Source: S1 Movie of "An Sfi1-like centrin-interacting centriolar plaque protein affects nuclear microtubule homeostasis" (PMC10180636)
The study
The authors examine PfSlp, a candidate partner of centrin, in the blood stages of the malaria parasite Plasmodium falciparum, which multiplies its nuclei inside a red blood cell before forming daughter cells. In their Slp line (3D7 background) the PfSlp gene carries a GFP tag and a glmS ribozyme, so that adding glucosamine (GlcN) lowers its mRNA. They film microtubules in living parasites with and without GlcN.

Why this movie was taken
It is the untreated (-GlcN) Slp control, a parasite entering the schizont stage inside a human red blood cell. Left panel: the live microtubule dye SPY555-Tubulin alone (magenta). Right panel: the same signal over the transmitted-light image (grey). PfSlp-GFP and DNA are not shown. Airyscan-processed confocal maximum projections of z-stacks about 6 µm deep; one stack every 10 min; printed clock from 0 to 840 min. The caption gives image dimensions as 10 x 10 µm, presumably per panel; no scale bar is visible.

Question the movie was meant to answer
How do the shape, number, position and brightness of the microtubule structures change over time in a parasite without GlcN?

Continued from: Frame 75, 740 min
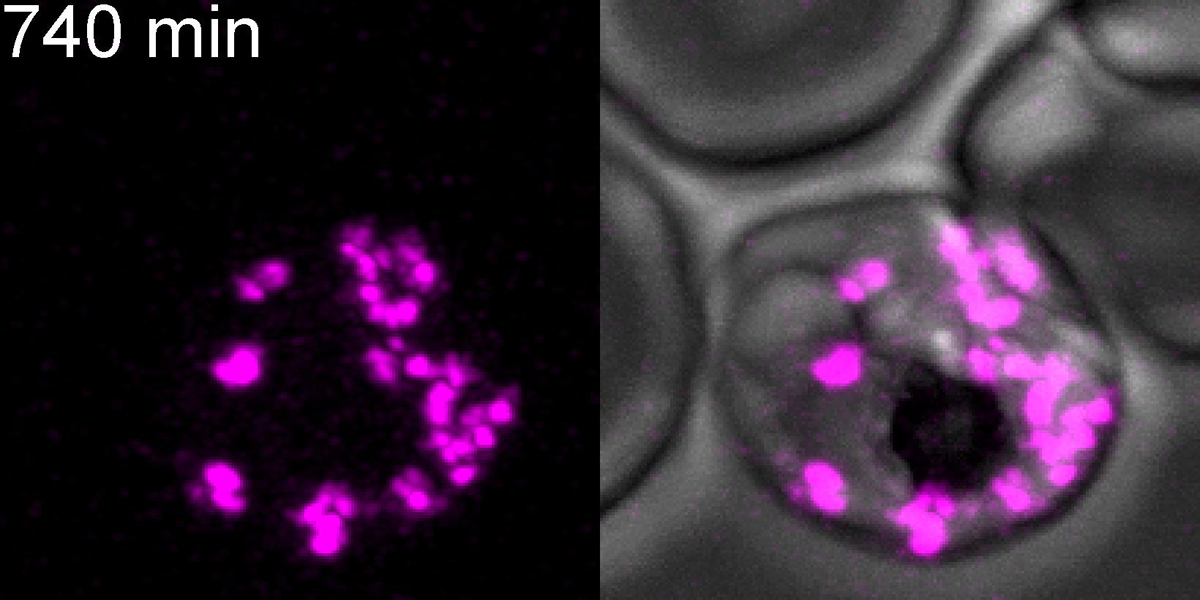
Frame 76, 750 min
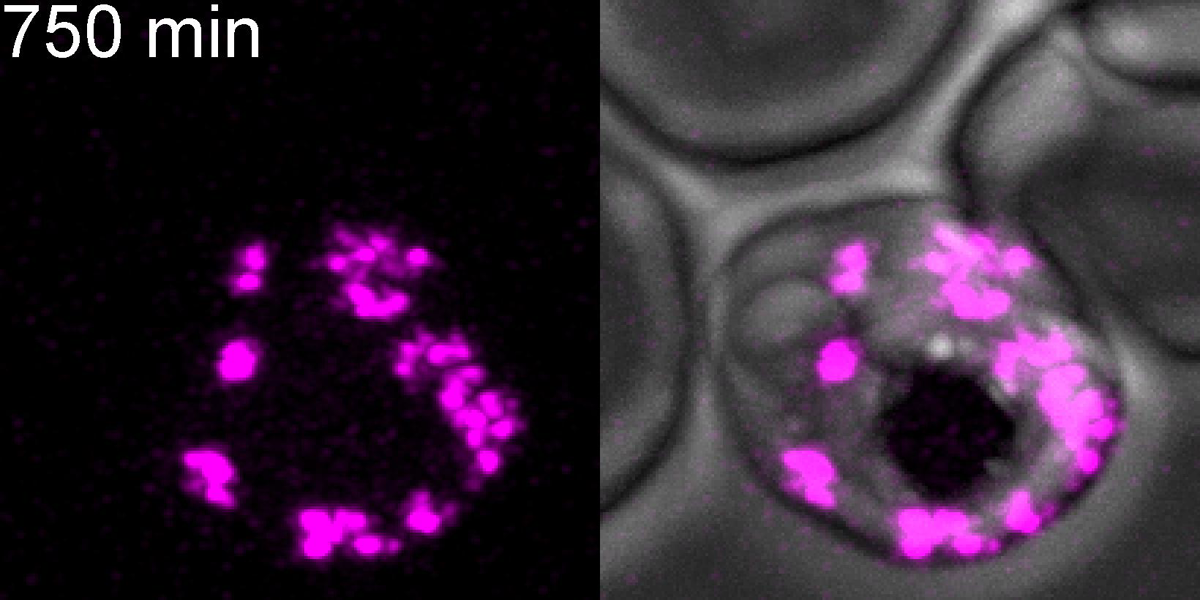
The parasite rearranges its late arrays again, and the foci beside the hemozoin now lie further out, leaving most SPY555-Tubulin in clusters near the periphery. Nuclei may be settling outward: in other work, centriolar plaques are tethered to the parasite plasma membrane, where daughter merozoites are assembled (PMC10727503). One 10-min step could also reflect rotation, so this needs to persist.

The upper-left pair turns but keeps its roughly 0.45 µm spacing, so its two foci probably belong to one nucleus or a small spindle. At the bottom, the tight cluster spreads into a row about 1.6 µm long with brighter side foci, suggesting that several arrays had overlapped rather than one spindle elongating.

The left spindle rounds up further and stays dense, now about 70 min without anaphase, longer than in round three and similar to round two. The lower-left structure becomes broader and three-lobed, perhaps beginning to open, but no poles have clearly separated. No merozoite outlines are visible.

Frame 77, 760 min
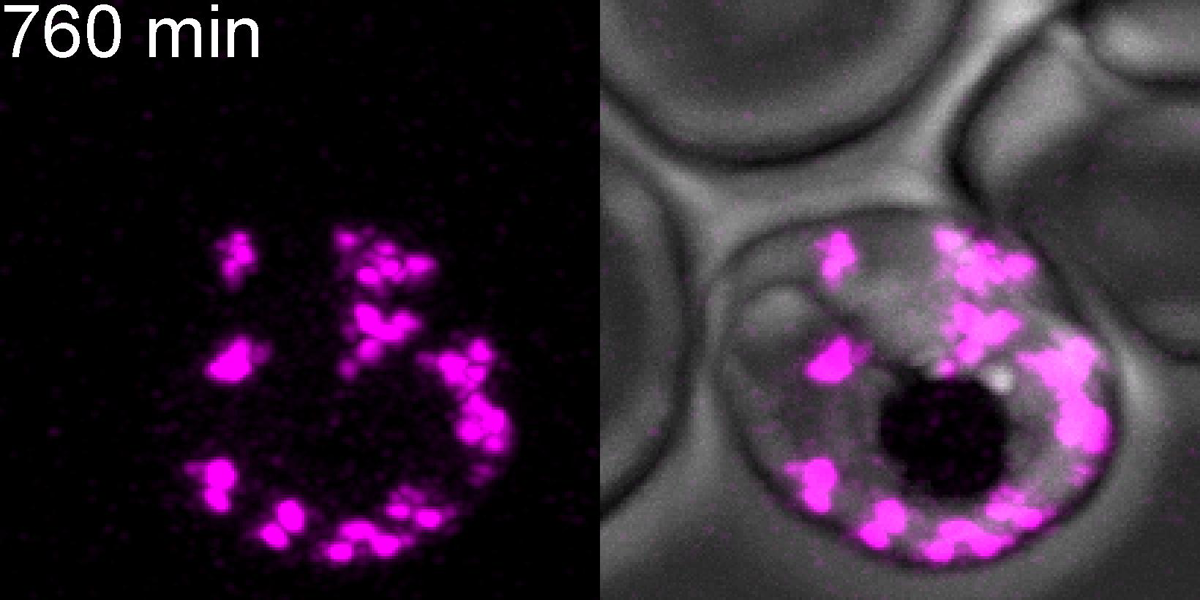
The parasite resolves some of its overlapping late arrays into separate units, still without a clear anaphase. At the bottom, the row splits into a pair of dense foci about 0.4 µm apart and a separate chain beside it. This supports my reading that several arrays had overlapped there. The spacing resembles that of the upper-left pair at 750 min, so the new pair may be a small spindle's two poles or sister arrays.

The outward settling I suggested at 750 min does not hold: the inner array of the upper cluster moves about 0.4 µm back toward the hemozoin, with weak foci trailing beside the food vacuole. Nuclei probably still shift or rotate.

The left spindle becomes wedge-shaped with a faint side extension but stays dense, about 80 min since compaction. The lower-left structure returns to two lobes, so it was not opening. Along the right edge, scattered foci gather into two tight clusters, by movement or projection. No merozoite outlines are visible.

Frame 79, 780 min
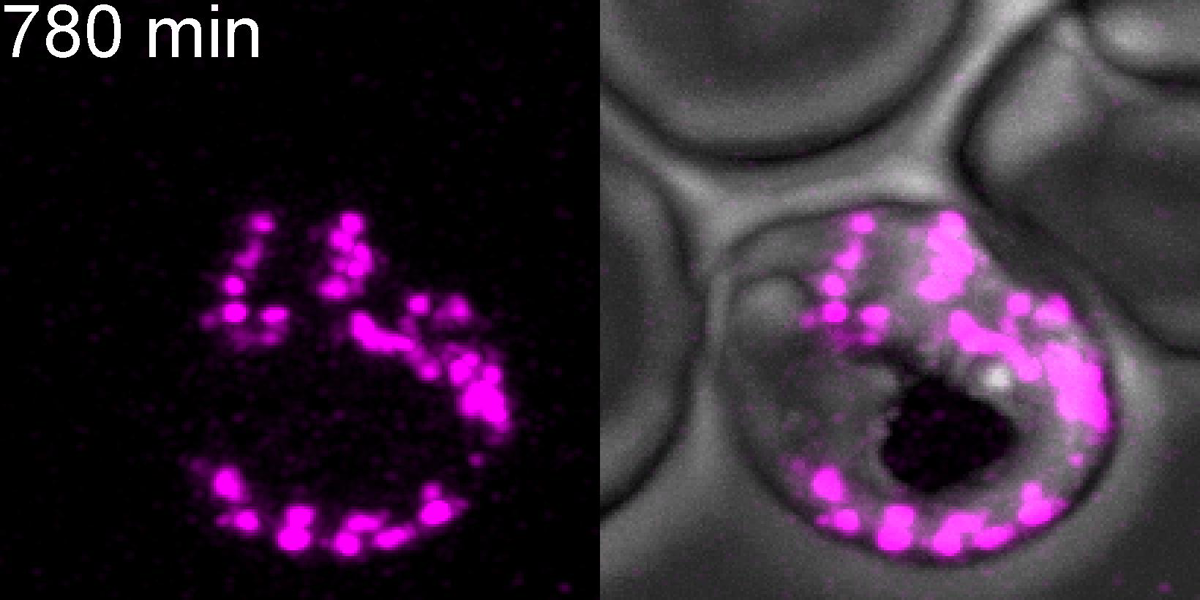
The parasite's last two obvious compact spindles now appear to open, the left one abruptly and the lower-left one gradually. The left spindle still has a dense main body at 770 min, with a small focus budding beside it. By 780 min only separate foci and weak SPY555-Tubulin remain, about 100 min after it condensed. That loss of dense polymer in 10 min matches earlier anaphases, although two poles cannot be assigned among the foci.

The lower-left lobes part at 770 min and lie about 0.7 µm apart by 780, which looks more like pole separation than their brief parting at 730 min.

The upper-left array stretches into a beaded chain about 1 µm long, possibly an elongating spindle, but material from the left spindle may overlap it. Beside the hemozoin, an inner array becomes a bar with a trailing focus; one frame cannot distinguish elongation from tilting.

The hemozoin turns irregular again, so its contents probably shift repeatedly. No merozoite outlines are visible.

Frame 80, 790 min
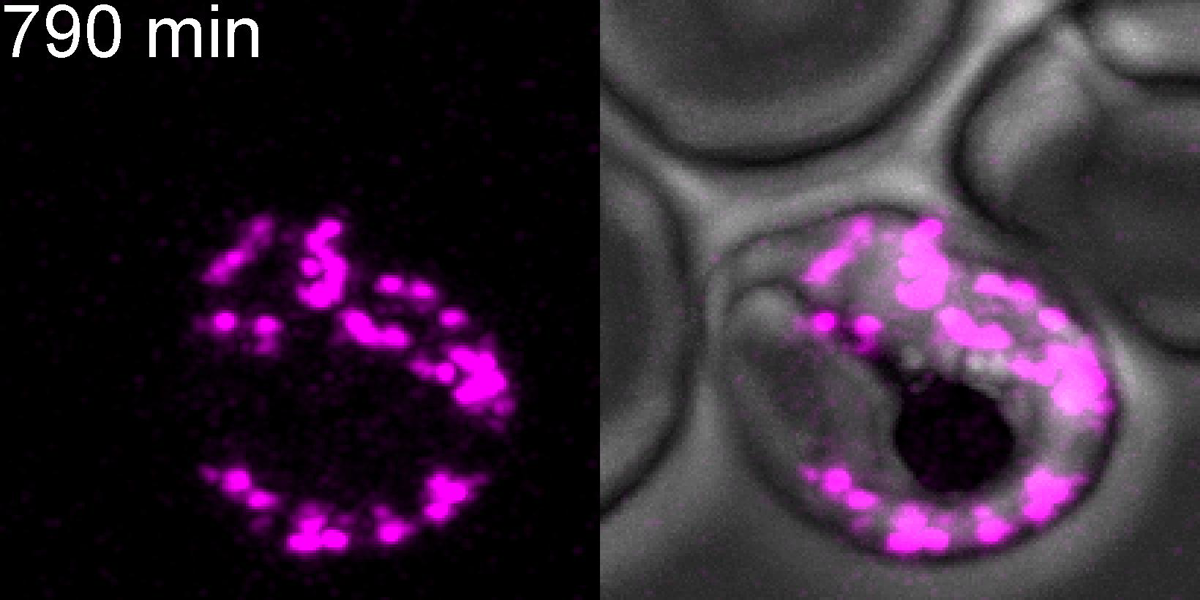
The parasite leaves its left spindle open for a second frame, which supports a real late anaphase rather than a brief loss of signal. Two small foci about 0.7 µm apart now stand where the dense body was, plausibly its poles, with only weak SPY555-Tubulin around them. The beaded chain above has come away from these foci and become a dim, smooth rod about 1.3 µm long. This supports overlap at 780 min, and the rod itself may be an elongating spindle.

The lower-left foci move back to about 0.5 µm apart, which weakens the pole separation I read at 780 min. They are also smaller, though, so the spindle may have disassembled and tilted.

Near the top, separate foci merge into a dense curved band, through bundling, growth or projection. The bar beside the hemozoin keeps its orientation, so it is a persistent array, but it does not clearly elongate.

The parasite's own border sharpens into a dark, straight edge running from the upper left to the food vacuole. The smooth pocket beyond it holds no arrays and is probably leftover host cytoplasm, so the parasite is C-shaped and its arrays line it. The hemozoin is round again, and no merozoite outlines are visible.

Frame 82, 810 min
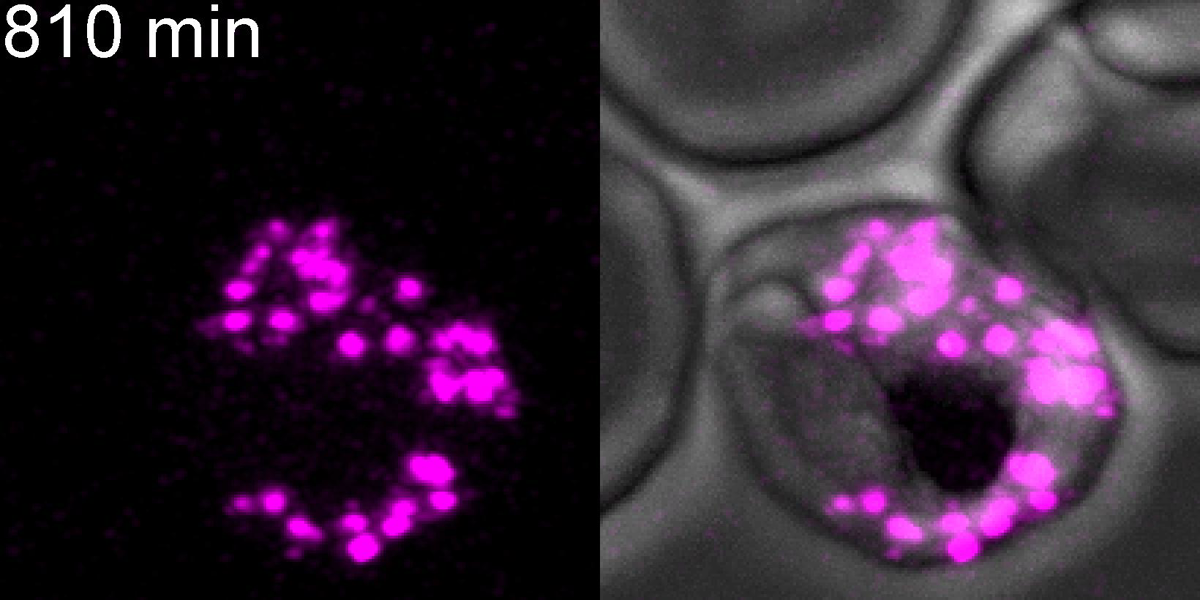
The parasite continues its staggered late divisions, and the array beside the hemozoin now looks like a genuine spindle separating. Its bar splits into two round foci about 0.6 µm apart by 800 min and 0.8 µm by 810, a steady one-way separation that tilting explains less well. The two foci left by the left spindle stay about 0.75 µm apart and grow denser, so these probable poles seem to be rebuilding microtubules after anaphase.

The dim rod above them gains a bright focus at its lower end by 800 min, then breaks into beads along the same line. This suggests that interpolar microtubules disassemble while a pole array regrows, although a neighbouring array could supply that focus. The lower-left foci remain separate, about 0.6 µm apart, again favouring an opened spindle.

The dense upper band breaks into several units at 800 min and clusters again, so its merger at 790 was probably overlap. Along the right edge, foci form two tight groups. Hemozoin becomes angular again, and no merozoite outlines are visible.

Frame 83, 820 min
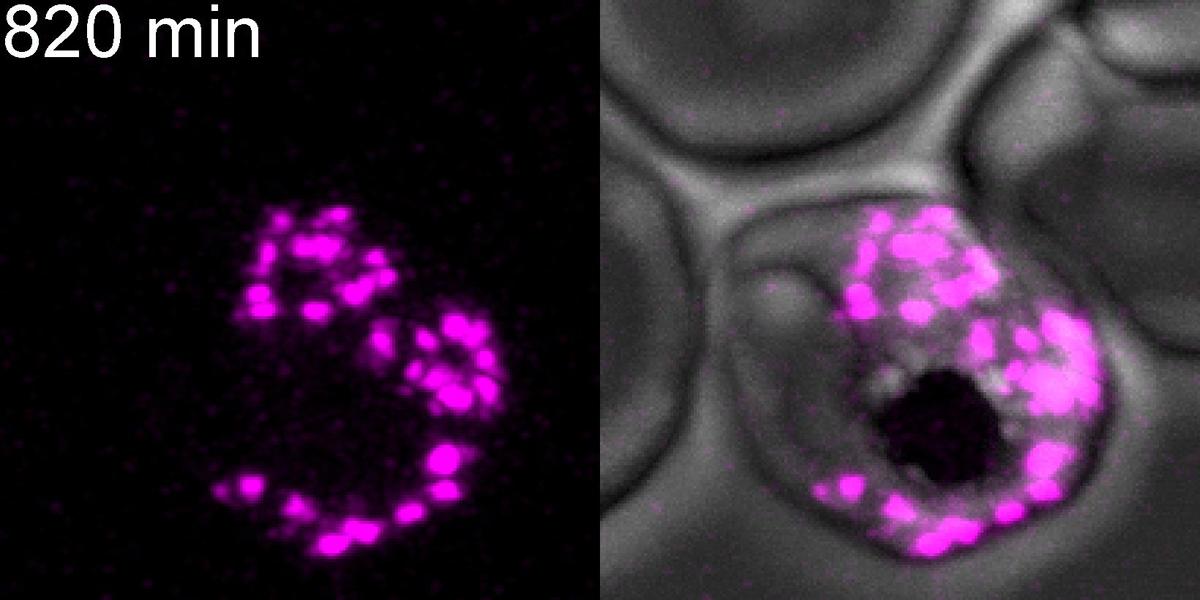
The parasite's late arrays separate and regroup without a clear rise in number. About 28 SPY555-Tubulin foci can be told apart, against 22-24 at 690 min but much as in most frames since 750 min, so the multiplication of arrays has slowed or stopped. Foci still do not equal nuclei, and overlap makes the count vary from frame to frame.

In the upper and right-hand clusters, dense masses resolve into foci arranged around darker centres. Those centres may be the bodies of several nuclei, with the microtubule arrays at their outer edges, but this arrangement must persist to mean anything.

The lower-left foci widen to about 0.8 µm, further support for an opened spindle. The left spindle's probable poles are about 0.9 µm apart, but one now touches the rod's lower focus.

The spindle beside the hemozoin becomes less certain: only one smeared focus remains near its old place. Its partner may have joined the right-hand cluster, so continued separation cannot be confirmed. The hemozoin rounds up again, with pale granules around it, and no merozoite outlines are visible.

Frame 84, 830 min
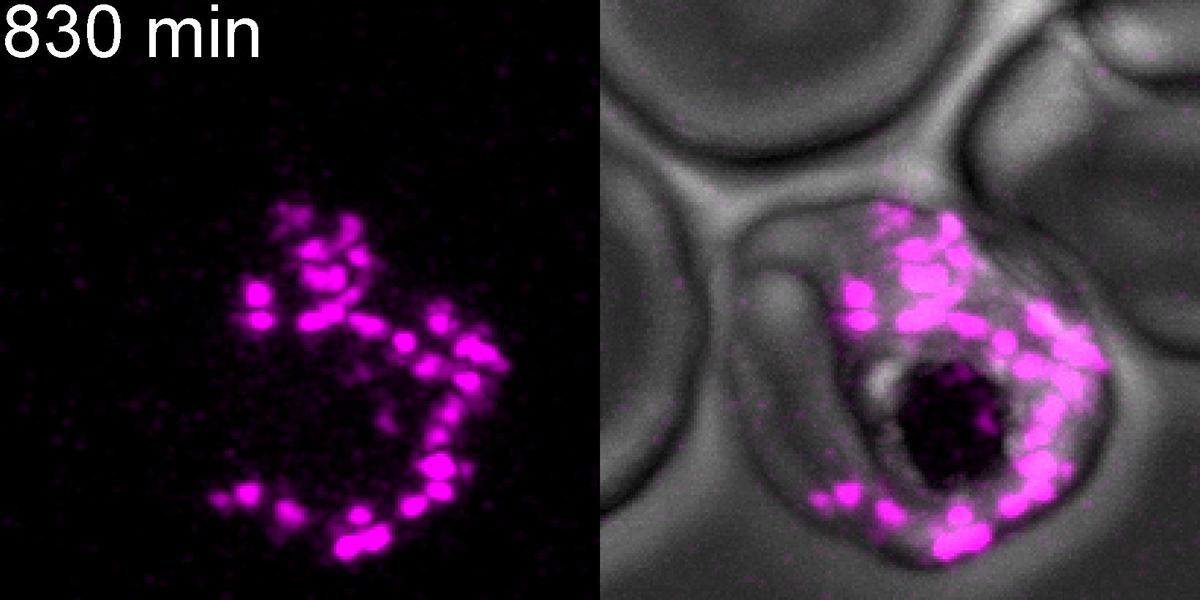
The parasite redistributes its late microtubule arrays without a clear new division, and they now form a nearly continuous arc around the food vacuole, along the parasite's C-shaped body. The right-hand cluster opens into a chain whose lower foci fill the former gap toward the bottom edge, while its upper foci connect with the upper cluster. Nuclei have probably shifted or rotated, since one 10-min step is short for building so many new arrays. The focus count stays similar, roughly 30 against 28.

The ring-like arrangement around darker centres at 820 min is gone, so I withdraw that reading of nuclear bodies. The beaded rod at the upper left is also lost as a distinct structure, leaving two foci about 0.45 µm apart at its lower end; its interpolar microtubules may have disassembled, or its upper part joined the neighbouring cluster.

The lower-left foci stay about 0.75 µm apart, supporting an opened spindle. The array beside the hemozoin can no longer be followed. The border with the smooth, array-free host pocket is sharp and continuous, which explains why the arc stays open on that side. No merozoite outlines are visible.

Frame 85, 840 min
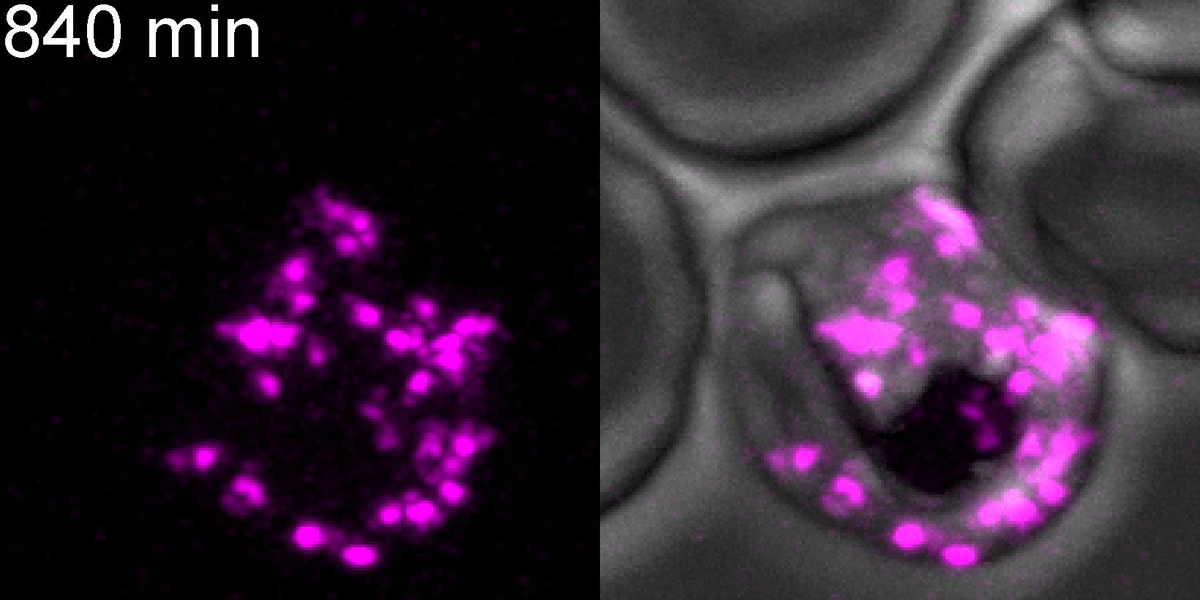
The parasite ends the recording still rearranging its late arrays, as the arc around the food vacuole breaks into groups with a gap at the right. The number of SPY555-Tubulin foci stays near 30, so nuclei have probably shifted rather than divided. The total SPY555-Tubulin signal, after rising steeply to about 750 min, has also stayed level since, as expected if net microtubule growth is ending, though saturation limits this. The lower foci move clockwise, but upper arrays drop toward the hemozoin, so rotation of the whole parasite cannot explain everything.

The lower-left foci now lie about 0.9 µm apart, continuing to favour an opened spindle. At the bottom, a dense cluster gives way to two foci also about 0.9 µm apart, by late anaphase or the loss of overlap. A dense, pointed body forms where the upper-left pair was, probably several arrays coming together; one frame cannot show a new compact spindle.

Across 840 min, this untreated parasite went from one array to two, four, about eight and then many, with increasingly staggered divisions. No merozoite outlines appear, so daughter-cell formation was not captured.

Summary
*Plasmodium falciparum* multiplies its nuclei in shared cytoplasm, each nucleus building a microtubule spindle inside an intact envelope (known from other work). This parasite starts with one fan-shaped hemispindle, which collapses into a compact spindle between 100 and 110 min. That spindle stays dense through 270 min, becomes a rod at 280 min, extends into one bundle with poles about 3.6 µm apart at 300 min and leaves two separate organizing centres by 310-330 min. Two second-round spindles open at 420-440 min, about 20 min apart, giving four structures by 460 min. These divide in staggered pairs at 510-550 min, leaving about eight by 570 min. A fourth round runs nucleus by nucleus to about 670 min. Each time, a dense spindle probably lengthens as interpolar microtubules push its poles apart; in the first division the total signal falls only after full extension. From 680 min the parasite carries many small arrays around the food vacuole, and one last obvious compact spindle opens at 780 min. Number and total signal level off from about 750 min. It ends with about 30 foci and no visible merozoites.

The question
The movie answers this partly. Shape cycles from fan (0 min) to dense body (220 min), rod (280 min; two more at 550 min), extended bundle (300 min) and separated foci (330 min). Number rises from one to two, four and about eight, clearly until 570 min; afterwards overlap and the lack of a DNA label prevent nuclear counts (730-840 min). Position changes from one site beside the hemozoin to a C-shaped, mostly peripheral arrangement that leaves an array-free host pocket (790-830 min). Peak brightness rises on compaction and falls at opening; the first rise (130-140 min) coincides with brighter transmitted light, the overall rise could also reflect dye uptake, and saturation hides late differences. One untreated cell provides a reference but cannot show what Slp does.

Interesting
1. Third-round spindles divide in pairs about 30 min apart, but the pairs are probably not sisters: at 470 min a strand joins an early-compacting structure to a late one. Sisters may fall out of step between divisions, perhaps by competing for limited replication factors (PMC13408688), or the local cytoplasm may set the timing. Fairly sure of the lag, unsure of kinship. Track nuclei with a nuclear and a centrin marker across many cells and compare sisters with neighbours.

2. The left late spindle stays compact for about 100 min (680-780 min), against 30-50 min in round three and 60-80 min in round two. Slower chromosome attachment, limited resources or light damage could delay it. Fairly sure of the duration unless neighbours replaced it in projection; unsure of the cause. Image kinetochores and DNA content, and vary the light dose.

3. The hemozoin repeatedly loosens and becomes compact again (irregular at 140, 730 and 840 min, round at 210 and 760 min). Because this already happens with a single spindle, crowding by nuclei cannot be the only cause; its crystals may move inside the food vacuole. Low certainty, because focus also changes. Image a vacuole-membrane marker and hemozoin in fast z-stacks, with and without microtubule or actin inhibitors.

